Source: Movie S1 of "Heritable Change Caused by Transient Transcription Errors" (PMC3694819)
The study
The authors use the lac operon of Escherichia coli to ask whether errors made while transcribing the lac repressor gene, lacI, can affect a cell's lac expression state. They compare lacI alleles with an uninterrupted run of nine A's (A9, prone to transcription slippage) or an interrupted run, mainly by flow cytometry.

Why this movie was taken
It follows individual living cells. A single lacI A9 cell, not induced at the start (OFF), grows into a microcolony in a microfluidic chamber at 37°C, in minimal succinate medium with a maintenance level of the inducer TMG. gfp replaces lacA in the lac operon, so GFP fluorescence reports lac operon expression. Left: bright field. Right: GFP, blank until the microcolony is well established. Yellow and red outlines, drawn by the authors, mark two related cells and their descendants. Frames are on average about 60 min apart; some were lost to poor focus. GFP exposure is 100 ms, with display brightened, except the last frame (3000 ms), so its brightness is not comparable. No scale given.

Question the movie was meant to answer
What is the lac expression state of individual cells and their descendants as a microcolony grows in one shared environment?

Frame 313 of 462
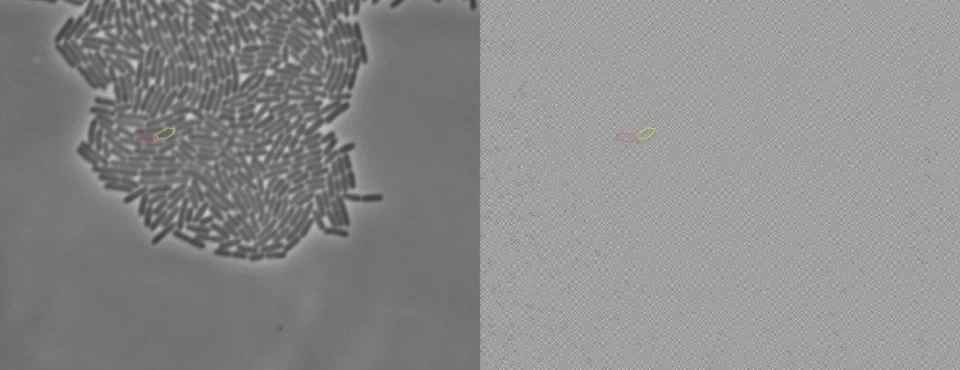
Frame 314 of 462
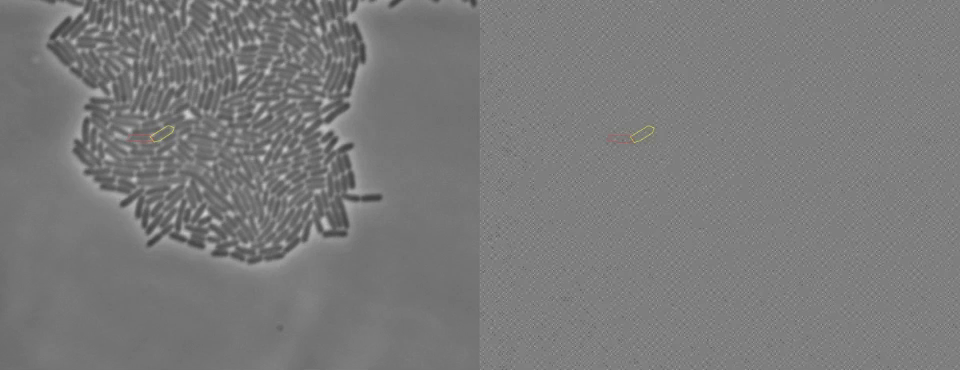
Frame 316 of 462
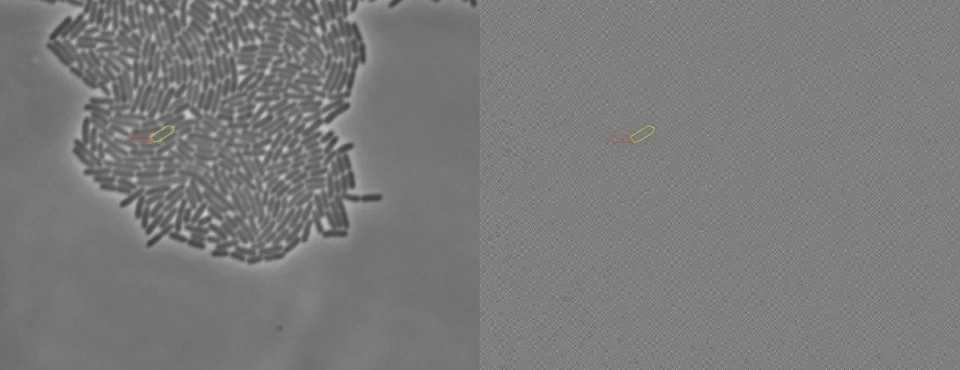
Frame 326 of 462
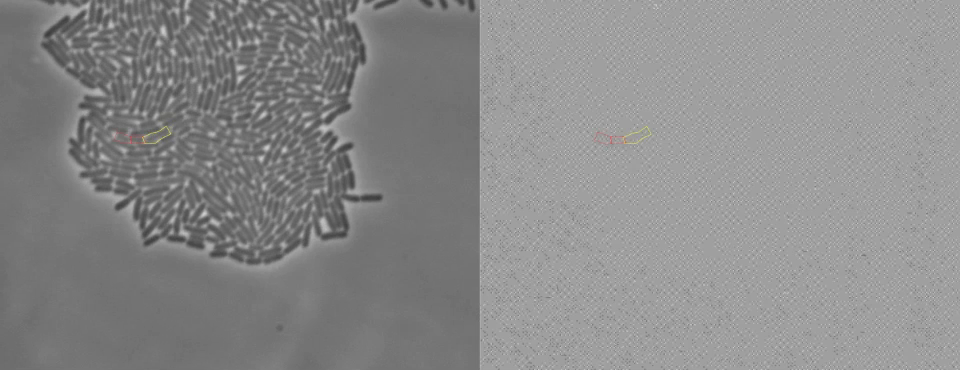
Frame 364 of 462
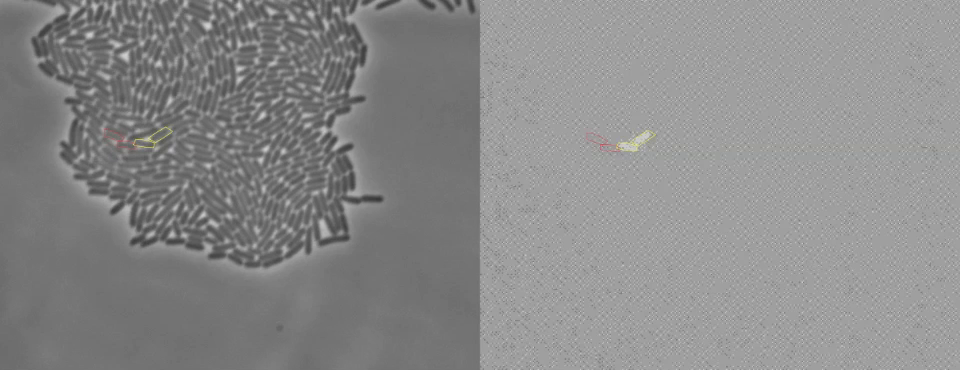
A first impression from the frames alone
Sister cells diverge in lac state within one cell cycle, and both states are then inherited side by side. Seen: the tracked cell has divided by 300 and both sisters are dark. The inner sister divides by 339 and her daughters become GFP-positive. Her ON descendants number two, three, four, then five. The outer sister's descendants grow to four and do not visibly fill with GFP, although ON cells touch them. Established: LacY-mediated TMG import makes the operon bistable at maintenance inducer. Inference: a cell-internal event in one sister was converted into a lineage-wide state. The relative GFP signal does not fall over roughly threefold family growth, which argues against passive inheritance alone. The movie cannot tell a slipped lacI transcript from ordinary noise or a mutation.

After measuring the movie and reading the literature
One sister cell switches on; both states persist
In one clonal E. coli colony, the descendants of one of two sister cells turned on their lactose genes while the other sister's descendants beside them stayed off, which is what the authors made the movie to show.

First, what cannot be tested: the movie has no lacI sequence, no washout of inducer and no control-allele film, so it cannot name the trigger. It follows one sister pair in one colony.

The lac operon can hold two states at an intermediate dose of TMG. An uninduced cell imports little and stays off. A cell that happens to make enough permease imports more, relieves its repressor and stays on. The finding says two sisters took opposite states and passed them on.

The pixels bear this out for that pair. The outlined cell has divided by frame 289. The yellow sister is still dark through 338, at 0.97 of background; faint signal appears at 339, once she has divided, and is clear by 351. At the end five of five of her descendants are bright (145 to 186 on a background of 34), and none of the red sister's four is. Carrying the outlines forward with bright-field motion supports the authors' lineages at most of 14 steps, though the red check is weak late, when the families interleave.

Two measurements cut against a stronger reading. The short exposures were stretched so hard that 66 to 90 percent of positive pixels sit on one grey step, so a flat ratio could hide a two- to threefold change. Doubling area without a fall, and late brighter pixels, still favour continued synthesis. And a halo model leaves two of four red cells 5 to 7 grey levels above prediction, about twice the local scatter. That may be model error or slight GFP; it is far below the ON cells.

The best explanation is a chance derepression amplified by permease feedback. 'Within one cell cycle' dates when the difference became visible; the cause could lie earlier, even in the mother. Population data in the paper support the rest: A9 cultures hold six to twelve times more ON cells than interrupted-run cultures, lacI mutation is about ten thousand times rarer, 96.8 percent of induced cells stay on, and ON founders without TMG give dark colonies.

None of the finding is new. The movie legend says that the yellow cell switches with its descendants and that the red relative and all its descendants remain off. Figure 2B shows the same cells. The group's 2009 paper has the same reporter and switch without, in the passages read, a lineage movie.

One small addition remains: two dim positive cells outside both families, one rising above controls from frame 401. Their ancestry is untraced, Figure 2B crops them out, and the known switch frequency would predict them. No other movie exists to test repetition.

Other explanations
1. lacI or operator mutation: not excluded by the movie. A9 lacI mutation frequency is 1.74 x10^-6 against A9 switching of 2.46 x10^-2. About 0.01.

2. Passive inheritance of one burst of stable GFP: against it, signal builds over several plateaus, area doubles without a visible fall, brighter pixels appear late; weakened by posterisation. About 0.04.

3. Local inducer difference: against it, adjacent red and unmarked cells do not fill with GFP. About 0.02.

4. Display artefact: excluded by the 3000 ms frame.

5. Wrong outlines: flow supports them at most steps, weakly for late red. About 0.03. It would change who is the OFF sister, not that one compact family is ON.

6. Ordinary repressor noise as trigger, within the bistable account: about 0.3; not separable here.

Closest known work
PMC3694819 (source; opened): same cells, same claim, same explanation. Nothing in the main finding is left as new.

PMC2652393 (opened at passages): the nearest other paper. Same lacZYA::gfp reporter, maintenance TMG, feedback model and heritable stochastic switching; 0.3% of wild-type cells epigenetically ON, about 1,000-fold above mutation. Differs: end-point microscopy of single cells, with gre and polymerase mutants instead of the A9 run; the passages read contain no sister-lineage time-lapse.

PMC3053318, PMC5864076, PMC3181209 (not opened; abstracts): models of stochastic lac switching. PMC4108355 (not opened; abstract): model of Lac permease bursts measured by Choi et al. 2008.

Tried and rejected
GFP ratio over time as a dilution test: rejected as strong evidence, because the display is posterised. My first statement that halo fully explains the red signal: narrowed, since a larger model leaves +5.0 and +6.6 in two of four cells. First flow check, 'other' column: coding fault, replaced by a check. Growth difference between families (five vs four cells): not pursued, n = 1 with hand-drawn outlines. Bright strip at the left border of the last frame: at the panel edge, ignored.

